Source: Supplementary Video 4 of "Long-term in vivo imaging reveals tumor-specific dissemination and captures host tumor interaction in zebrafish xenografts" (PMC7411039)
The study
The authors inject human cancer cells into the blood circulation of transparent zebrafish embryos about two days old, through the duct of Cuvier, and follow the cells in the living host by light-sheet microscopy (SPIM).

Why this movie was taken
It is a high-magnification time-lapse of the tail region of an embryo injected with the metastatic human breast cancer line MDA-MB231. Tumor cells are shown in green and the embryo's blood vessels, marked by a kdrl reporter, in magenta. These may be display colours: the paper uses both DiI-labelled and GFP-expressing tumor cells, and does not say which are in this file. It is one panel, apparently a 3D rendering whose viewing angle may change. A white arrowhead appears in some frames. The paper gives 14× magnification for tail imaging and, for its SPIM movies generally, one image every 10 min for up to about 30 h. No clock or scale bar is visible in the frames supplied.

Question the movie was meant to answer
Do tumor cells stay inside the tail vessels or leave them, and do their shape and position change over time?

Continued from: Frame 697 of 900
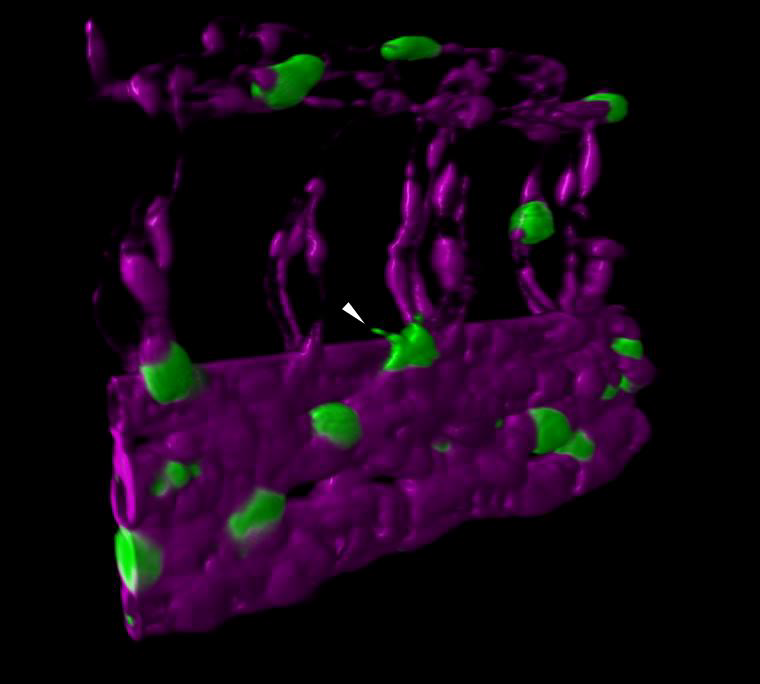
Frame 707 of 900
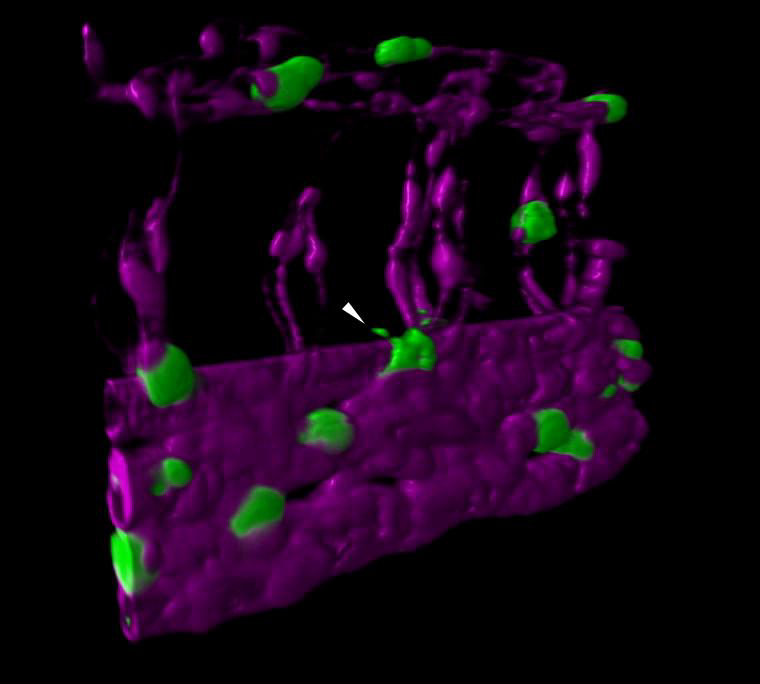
The arrowed cell pulls in part of both probes while staying anchored. Its body becomes more compact, the headward process leaves only a separate tip beside it, and the knob at the foot of the intersegmental vessel shrinks to small traces. Repeated extension and shrinkage at the same two sites fits local actin remodelling, though the tip could be a shed fragment or the end of a stalk too thin to render. Crossing is still not shown.

In the plexus, the cell headward of the arrowed cell shifts farther headward, by more than the slight tissue drift, with a small lobe leading; slow crawling or a flow-assisted shift both fit. The small cell near the cut end rounds up and loses its tailward lobe, so my suggestion that it was breaking up now looks less likely than blebbing or reshaping. Two faint tumor traces near the lodged pair vanish, probably moving deeper or washing away.

Dorsally, the middle cell slides headward and becomes two-lobed, while its kdrl-ringed neighbour holds.

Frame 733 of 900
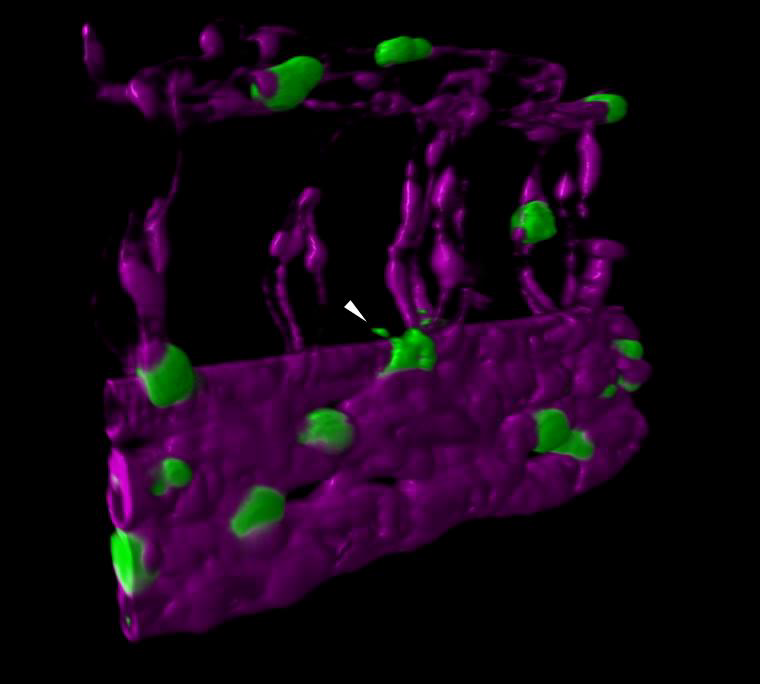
The tumor cells and vessels show no visible change over this interval. The arrowed cell keeps its compact, anchored body, the separate headward tip and the two traces at the foot of the intersegmental vessel, while the dorsal, intersegmental and plexus cells keep identical outlines. Only the arrowhead shifts slightly, so one recorded time point is probably being held again, and the stillness says nothing about adhesion or how long the probes last.

The held view does show that the arrowed cell's lower edge is cut off along a smooth curve of kdrl signal and fades at its headward corner. The lower body therefore probably lies partly beneath endothelium, while its upper side and the tip extend past the visible vessel edge. That could be a cell straddling the wall, but a cell inside a poorly labelled vessel mouth would look similar, so crossing is still not shown.

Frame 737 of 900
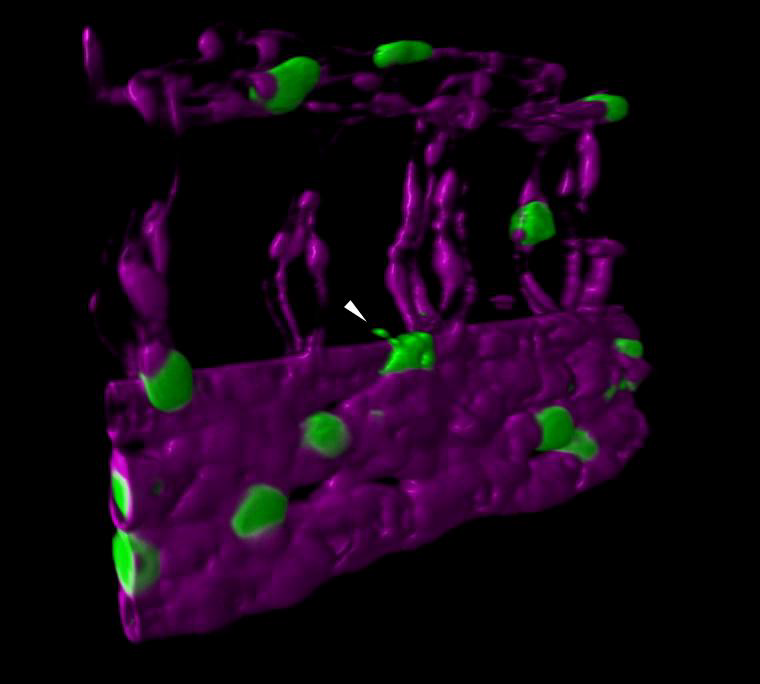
The small plexus cell near the cut end has probably travelled headward inside its vessel. It vanishes from the side view, leaving a faint trace, as tumor signal that had been only a fleck on the rim of the open lumen enlarges to fill much of its kdrl-positive ring. The cell had been advancing headward in small steps; this last one is longer than its own width and happens in one imaging step, so flow-assisted release fits better than slow crawling. The earlier fleck means a second cell just beyond the cut end could have contributed instead. Either way, the ring around the signal is good evidence for a cell inside a vessel, repeating the earlier passage through the same lumen, and it makes my blebbing idea for the small cell less likely than movement beneath endothelium.

The arrowed cell stays anchored. Its headward tip is again nearly joined to the body by a thin link, supporting one persistent process over a shed fragment, while the traces at the intersegmental foot almost disappear. Crossing is still not shown.

The plexus cell headward of it loses its lobe and rounds up, and the dorsal two-lobed cell smooths into one elongated body. Toward the tail tip, a small patch breaks into scattered traces.

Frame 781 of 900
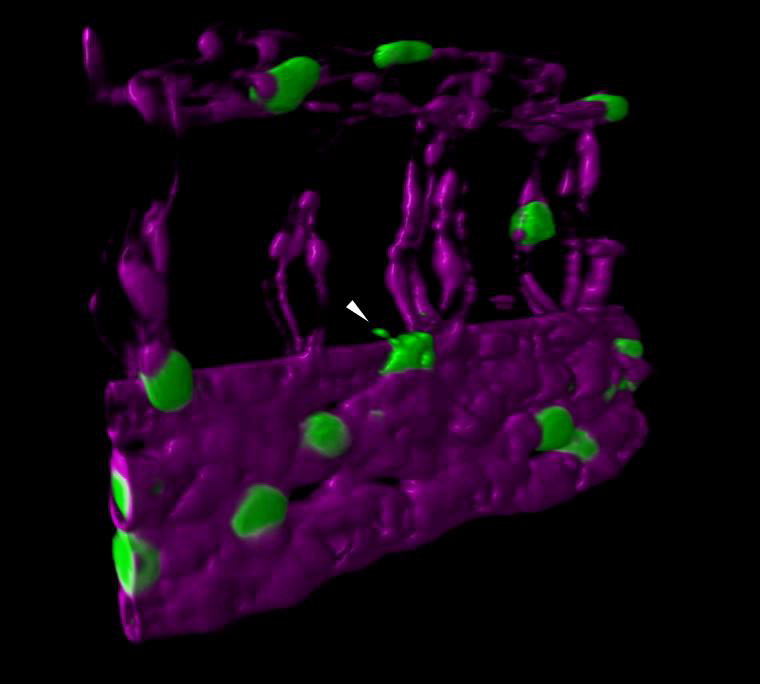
The tumor cells and vessels show no visible change over this interval. The arrowed cell keeps its anchored body, the thinly linked headward tip and the faint trace at the intersegmental foot, while the dorsal, intersegmental and plexus cells keep identical outlines. Only the arrowhead shifts slightly. As before, one recorded time point is probably being held, so this stillness is not evidence of firm adhesion or a lasting probe.

The held view does show more of the two cells at the cut end. Both have flat, bright faces flush with the opened vessels, so the edge of the imaged volume probably slices through them and the rest of each cell may lie outside it. The upper one occupies much of its kdrl-positive ring, leaving a narrow gap, which fits a cell large enough to obstruct flow, though one section cannot show whether it is wedged, adherent or passing. Crossing by the arrowed cell is still not shown.

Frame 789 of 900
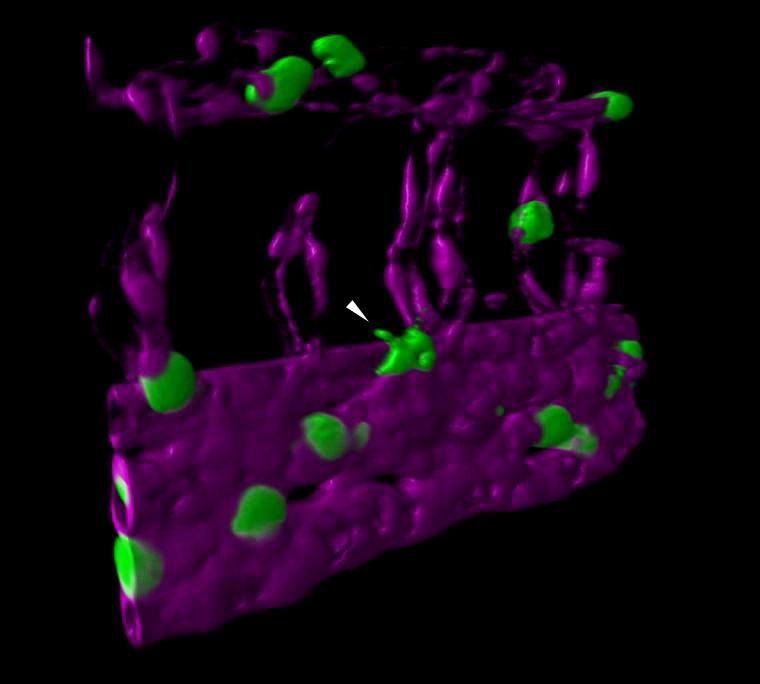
The arrowed cell enters a more active shape while still anchored: its body becomes angular and lobed, and both probing sites extend again. The headward tip joins the body through a continuous stalk, which strongly supports one process over a shed fragment. A peak rises toward the intersegmental foot, with a dotted trail of tumor signal running up beside the vessel, probably a process partly hidden by endothelium. Renewed extension at the same two sites fits actin-driven probing, but crossing is still not shown.

In the opened lumen at the cut end, tumor signal shrinks to a small patch and leaves most of the kdrl-positive ring open. That cell has probably shifted along the vessel, so my suggestion that it could obstruct flow now looks weaker.

Dorsally, the middle cell moves well headward, close to its ringed neighbour, and becomes indented, in keeping with loose attachment. In the plexus, a small body appears just tailward of the cell headward of the arrowed one, perhaps the earlier faint trace surfacing or a new fragment.

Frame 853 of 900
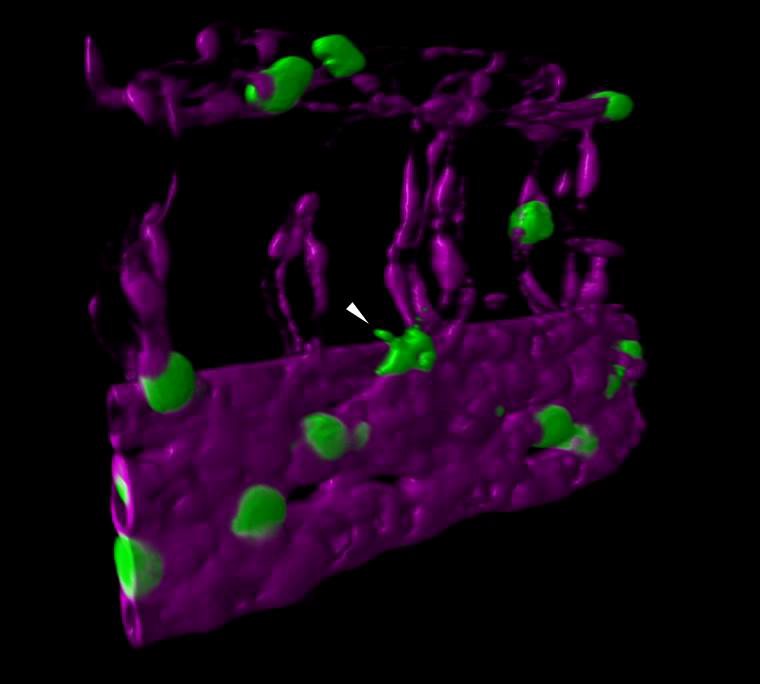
The tumor cells and vessels show no visible change over this interval. The arrowed cell keeps its lobed, anchored body, its continuous headward process and the dotted trail at the intersegmental foot, while the dorsal, intersegmental and plexus cells keep identical outlines. One recorded time point is being held again, so the stillness says nothing about adhesion or how long the probes last.

The held view shows the arrowed cell with bright edges, a pointed headward corner and a small rounded tailward lobe, all present in earlier images too. Its lower edge still ends along a smooth curve against the kdrl-positive surface, much as before, so my reading that part of the lower body lies beneath endothelium still stands. The plexus cell headward of it, and the small body beside that cell, look dimmer and fade into kdrl signal, so they probably lie deeper. The arrowed cell's upper side and process still extend past the visible vessel edge. Straddling the wall and lying in a weakly labelled vessel mouth remain equally possible, so crossing is still not shown.

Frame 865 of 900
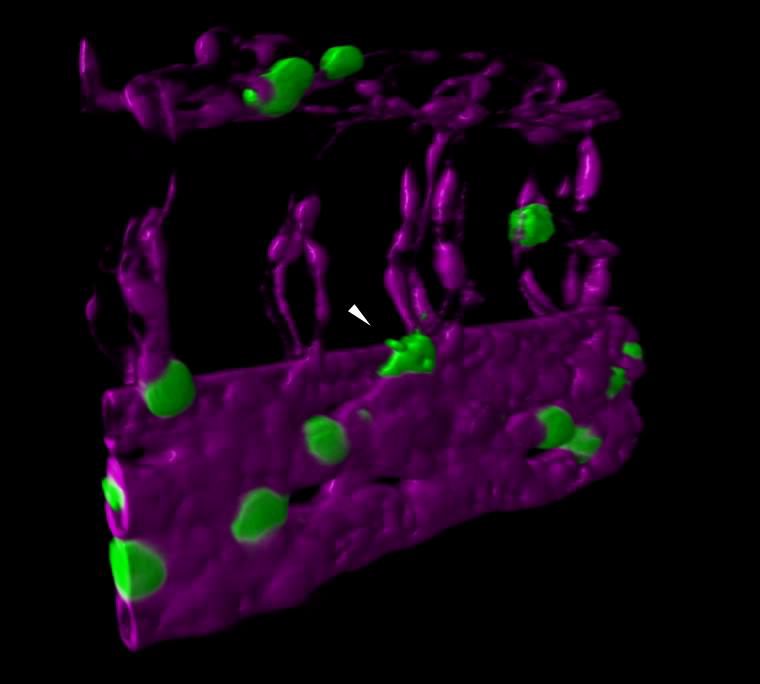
The arrowed cell draws in its probes again without leaving its anchor. Its headward process folds back or shortens to a small finger against the body, less than half its previous reach, the rounded tailward lobe becomes smaller, and the dotted trail at the intersegmental foot is reduced to almost nothing. Extension followed by partial retraction at the same sites again fits actin-driven probing, and crossing is still not shown.

Dorsally, the tailmost cell vanishes, probably released into flow or shifted beyond the imaged volume, so it was less firmly held than the kdrl-ringed cell, which stays. The cell beside that one loses its indentation and becomes a smooth oval.

In the plexus, the cell next to the vessel-free gap elongates and gains a corner at the gap's edge, which could be a protrusion or moulding by the vessel. The small body near its neighbour dwindles to a trace. At the cut end, tumor signal in the lumen enlarges and overlaps the kdrl-positive ring, so that vessel is still holding or receiving cells. All of this occurs in one late step after a hold.

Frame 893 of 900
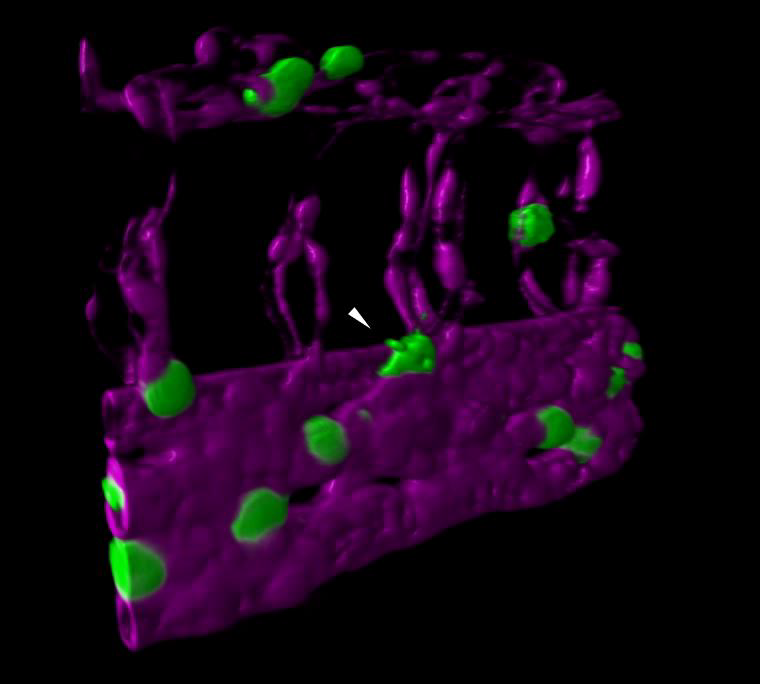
The tumor cells and vessels show no visible change over this interval. The arrowed cell keeps its anchored body, the short finger folded against it and the faint traces at the intersegmental foot, while the dorsal, intersegmental and plexus cells keep identical outlines. One recorded time point is probably being held again, so the stillness is not evidence of firm adhesion or of an end to probing.

The held view does qualify the evidence at the cut end. Tumor signal there spans part of the lumen but also crosses one side of the kdrl-positive ring, so this cell is less cleanly enclosed than before. It could be pressed against the wall, bulging past the edge of the imaged volume, or overlapping the wall in depth.

Near the movie's end, the arrowed cell has changed shape repeatedly at the vessel base without its body clearly leaving, whereas other cells moved or disappeared. Probing is well supported, but crossing of the endothelium is still not shown.

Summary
The zebrafish tail works as a trap with uneven grip: blood delivers MDA-MB231 cells, and narrow vessel entrances, slow plexus flow and probably adhesion hold some of them. The movie contains 61 recorded images, the later ones held longer on screen. At the paper's usual 10 min that is about 10 h, but companion clips run at 3 and 7 min, so times are given as frames.

At frame 1, tumor cells already occupy intersegmental vessel bases, the dorsal vessels and the venous plexus. Between frames 1 and 465, many cells arrive, shift or vanish. Two leave an intersegmental vessel in turn, and another slides down its vessel (frames 367–397) and probably drains into the plexus. The intersegmental base nearest the cut end changes occupants before holding one from frame 357.

At the central intersegmental base, a smooth cell becomes protrusive around frame 149. It, or possibly a replacement between images, sends its longest process headward at frame 465, about two-thirds of a cell diameter. A process persists there through 13 consecutive images (frames 447–853) and is largely drawn in by frame 865, while a second site at the intersegmental foot extends and retracts. This is probably actin-driven probing around a fixed attachment. Meanwhile plexus cells move headward, a dorsal cell vanishes by frame 865, and others stay lodged.

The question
The movie answers the question partly. Shape and position clearly change: the arrowed cell remodels, and plexus and dorsal cells shift or disappear. Many cells follow vessel paths, and kdrl-positive rings around tumor signal in the open lumen at frames 255 and 737 strongly support cells being inside vessels, each as a plexus cell disappears from the side view nearby.

Whether cells leave is unresolved. The arrowed cell's process reaches space without kdrl signal from about frame 447, consistent with early extravasation, but its body stays at the vessel base with its lower edge bounded by kdrl signal. No body clearly crosses the endothelium by frame 893. Surface rendering, weak kdrl signal and the interval between images could hide a crossing or mimic one.

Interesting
1. Two cells at similar intersegmental bases differ: one stays smooth from about frame 377 to 893, the other keeps probing. Local flow, endothelial adhesion or tumor cell state could decide this. The difference is clear, its cause unknown. Faster imaging with an actin reporter and flow mapping, plus integrin or Arp2/3 inhibition, could test it.

2. kdrl-positive endothelium crosses one dorsal cell from about frame 465 and rings it from frame 589; another ring girdles a lodged intersegmental cell from frame 367. This could be simple enclosure in a lumen or active wrapping, which in other zebrafish work promotes tumor cell exit (PMC8222393). Confidence in wrapping is low. Optical sections with membrane and lumen labels would separate these.

3. Plexus cells move headward at different speeds. One covers four to five cell widths in seven images and reaches the open lumen (frames 159–255, if it is a single cell); the one headward of the arrowed cell covers only about one and a half in fifteen (frames 407–737) and barely moves in the last two steps. Venous flow could push one past weak contacts while the other crawls or sticks. Movement is fairly certain, mechanism and cell identity less so. Temporarily slowing the heart, while tracking single photoconverted cells, would test dependence on flow.

